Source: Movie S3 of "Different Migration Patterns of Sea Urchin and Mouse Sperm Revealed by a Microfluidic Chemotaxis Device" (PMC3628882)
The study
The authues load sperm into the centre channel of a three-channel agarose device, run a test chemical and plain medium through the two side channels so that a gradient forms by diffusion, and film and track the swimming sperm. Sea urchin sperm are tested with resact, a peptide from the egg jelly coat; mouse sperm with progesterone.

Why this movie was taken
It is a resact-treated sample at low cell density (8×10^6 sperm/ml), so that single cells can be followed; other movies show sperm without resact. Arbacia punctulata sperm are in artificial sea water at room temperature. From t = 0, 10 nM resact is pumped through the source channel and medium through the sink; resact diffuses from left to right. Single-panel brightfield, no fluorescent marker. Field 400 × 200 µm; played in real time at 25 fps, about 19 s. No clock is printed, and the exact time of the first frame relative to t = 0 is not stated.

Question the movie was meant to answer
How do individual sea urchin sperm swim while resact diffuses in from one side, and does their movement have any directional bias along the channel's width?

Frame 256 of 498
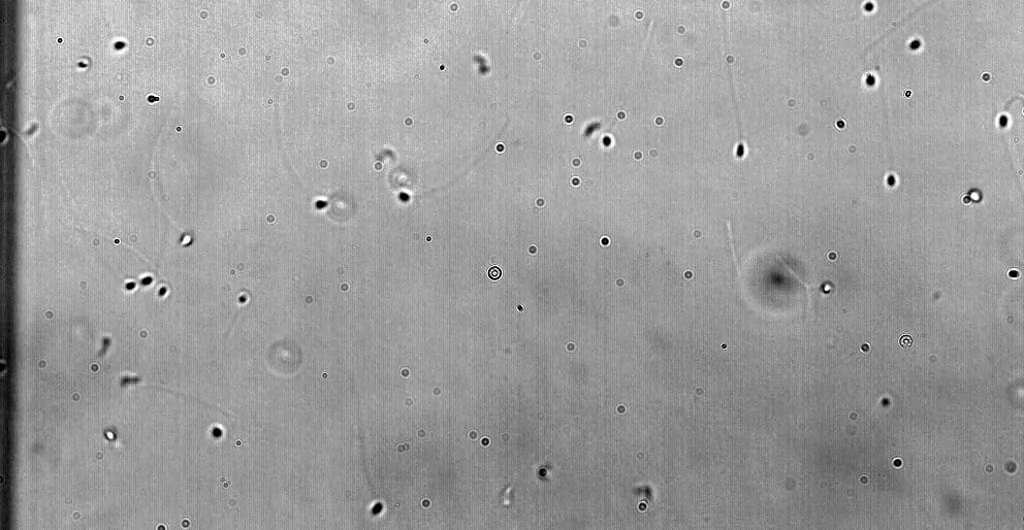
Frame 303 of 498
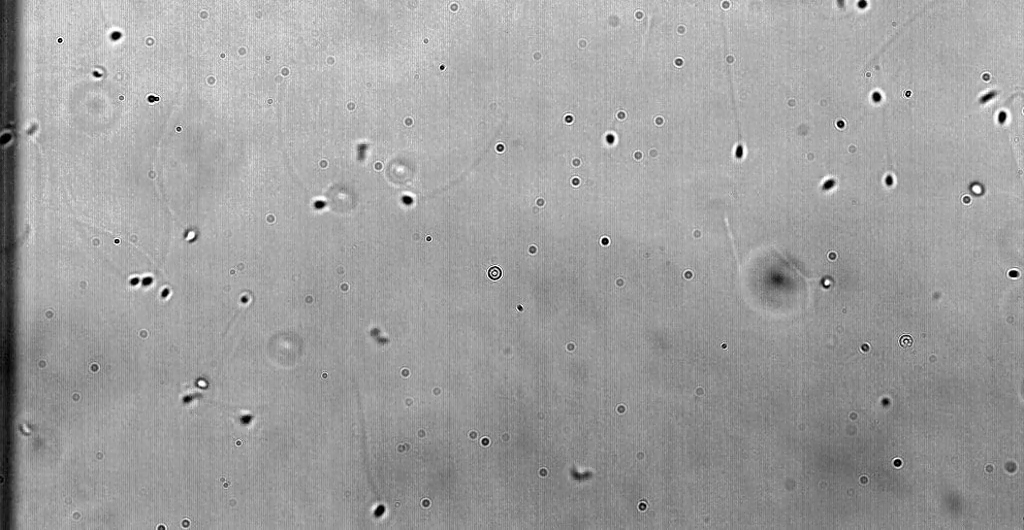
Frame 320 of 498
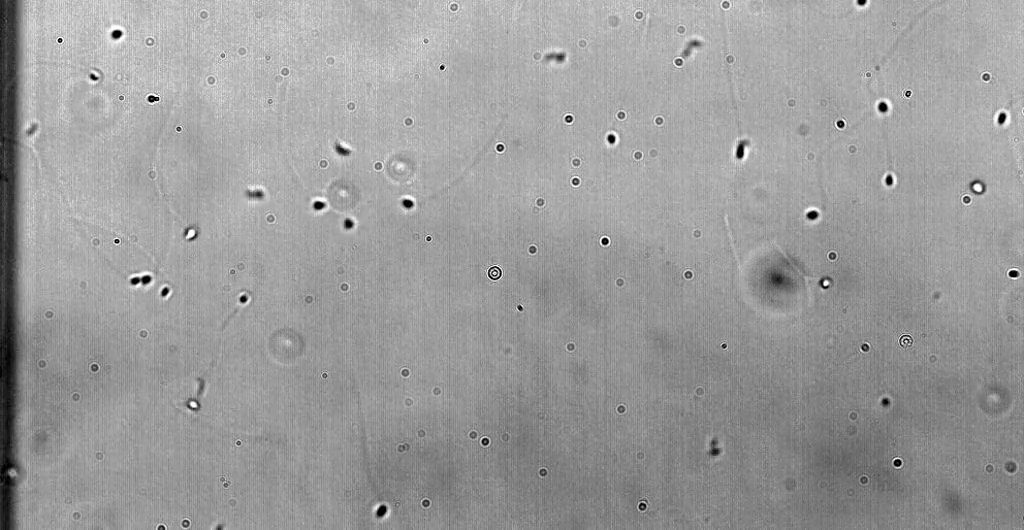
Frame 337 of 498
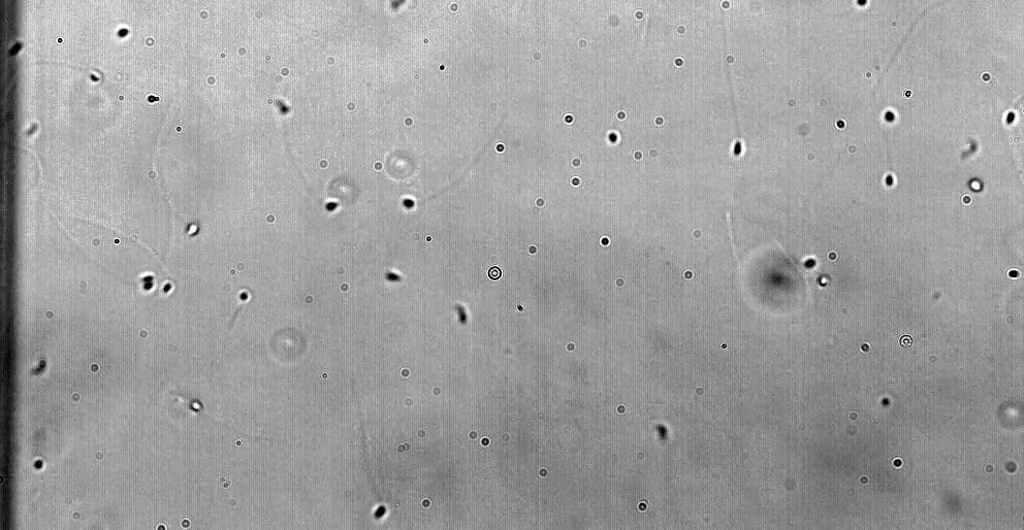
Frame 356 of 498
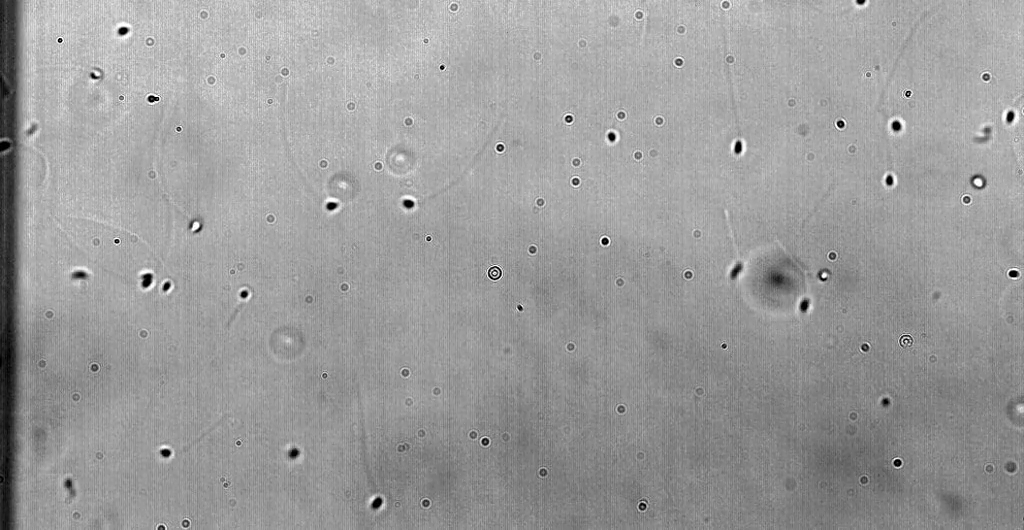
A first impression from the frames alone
A sperm at about a tenth of normal speed traces a broad counterclockwise arc similar in size to the fast swimmers' loops. The notes describe this crawler in pieces. Joined across the contact sheets, its path is one large C: sourceward, then along the channel, then away, turning counterclockwise like most curved tracks. My rough three-point estimate of mean radius is about 60 µm, although one bend near frames 370–384 is sharper and the ends are straighter. Fast circlers make loops 80–140 µm across. At low Reynolds number, path curvature is set by waveform and does not depend on beat frequency, so slowing the same asymmetric beat should keep the circle and lengthen the lap. That fits low beat frequency with preserved asymmetry better than random adhesion, and it makes the turn away from the source an intrinsic arc, not a decision about the gradient.

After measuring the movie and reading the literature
Slow sperm's curved path has a sharp kink
One sea urchin sperm (1 of 1 tracked) swimming at about a tenth of normal speed traces a broad C, but the C is two gentle arcs of similar curvature joined by one sudden 40–50° turn of unknown cause, not one loop of the size drawn by fast sperm.

The cell is real, but everything about it rests on one cell. Between frames 247 and 451 a compact-headed sperm enters near the sink side, moves toward the source, runs along the channel and turns back out. It averages 29 µm/s against about 240 µm/s for fast sperm. Its net turn is about 125-143 degrees, counterclockwise on screen. Stuck cells drift slowly the opposite way to its main leg, so it propels itself.

The single arc does not survive full-rate tracking. One circle fits with R = 76 µm, which resembles fast loops, but misses the path by 4.1 µm where noise alone gave at most 1.35 µm. The path is two gentle arcs, R about 141 and 160 µm, joined by a turn of 40-50 degrees near frame 374. Fast circlers that fit well have radii of 48-132 µm here and 30-102 µm in control, so the arcs are about twice as wide. The first reader's 60 µm blended arcs and corner.

What causes the corner is unknown. The head passed about 3 µm from a stationary object at frame 340 and moved little at frames 367-373 before leaving in a new direction. However, stationary objects are within 28 µm throughout the track, the near-stall is not exceptional, and closer passes by swimmers and other contacts gave no kink. Contact is therefore possible but not supported. A chemotactic turn is unlikely this close to the sink, where modelled resact is near zero, but a spontaneous turn is not excluded.

Part of the interpretation holds. Both arcs bend the same way with overlapping curvature (-7.1 and -6.3 per mm), and curvature shows no large change as speed halves, though with wide intervals. A steady path bias fits this better than pivots alone. That the bias is a preserved waveform asymmetry at low beat frequency is untested: the tail is not resolved at 25 fps, and human sperm show that frequency and steering can change independently. Handedness is weak evidence: 66 of 109 fast tracks here are counterclockwise and 87 of 102 in control clockwise. No usable group of slow cells exists.

The paper plots slow cells in Fig. 4A without comment and describes asymmetric-beat circling; it does not analyse this path. Curved paths and abrupt turns are known. Interest is low.

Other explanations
1. One intrinsic circle of fast-swimmer size, same beat run slowly. For: net counterclockwise sweep, blended R 76 µm. Against: misfit test, arcs twice as wide, kink. About 5%.
2. Contact or snagging turns in a cell with steady curvature (a special case of the best reading, naming the kink's cause). For: close pass at frame 340, tail length of about 50 µm would still reach at frame 374 (inference). Against: a check results above. About 15%.
3. Only contact pivots, no intrinsic curvature. Against: both arcs are curved between events. About 8%.
4. A Ca2+-type turn of a resact-stimulated cell. For: sharp turn between straighter runs is the known pattern, speed rises after it. Against: it leads away from the source; the cell is only about 85 µm from the sink wall, where the modelled resact in the first 38 s is close to zero on the plotted scale of 250 pM. Not excluded, because the cells can respond to very low doses (paper) and spontaneous turns are possible. About 12%.
5. Residual flow, or tracking swap. Against: drift slow and opposite; one isolated head frame by frame through the kink. About 5%.

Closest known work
Nearest: PMC4354980 (opened, passages), mouse sperm: in non-rolling cells waveform asymmetry dictates circular paths, sparse rolling gives abrupt spontaneous turns, and loose attachments change paths. Same: curved path plus abrupt turn. Differs: species, flagella resolved. Left as new: only that one slow sea urchin sperm has the same gentle curvature before and after a kink (n = 1).
PMC8249298 (opened, passages): sea urchin sperm near a wall have nearly planar asymmetric beats, circular paths, about 38 Hz, yaw rate about speed over radius. Differs: normal-speed cells.
PMC5680276 (opened, passages): tethered human sperm; progesterone slowed the beat yet increased rotation, so a slower beat need not keep the same asymmetry, which counts against assuming it here.
PMC4557273, PMC7093112, PMC4365479: search openings only; chemotactic turns in sea urchin and Ciona.
That low-Reynolds-number path curvature depends on waveform and not on frequency is established knowledge.

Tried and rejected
My own first explanation of the kink, contact with a stuck object or a nudge by a passing swimmer, was tested against the rest of the track and not supported. A first tracker locked onto a tethered neighbour before frame 276 and was replaced. Pointwise curvature was too noisy and gave way to segment fits with block bootstrap. Slow-cell group: the automatic list includes broken joins; three other candidates all turn counterclockwise (-10, -50, -91 degrees), but one is a short out-of-focus approach, one fades in and out of focus and one moves under 5 µm/s with a straight tail, so no shared handedness is claimed. A suspected new filament on the crawler's route was not clear. Checks gave no output and were rerun. Searches found no direct match.

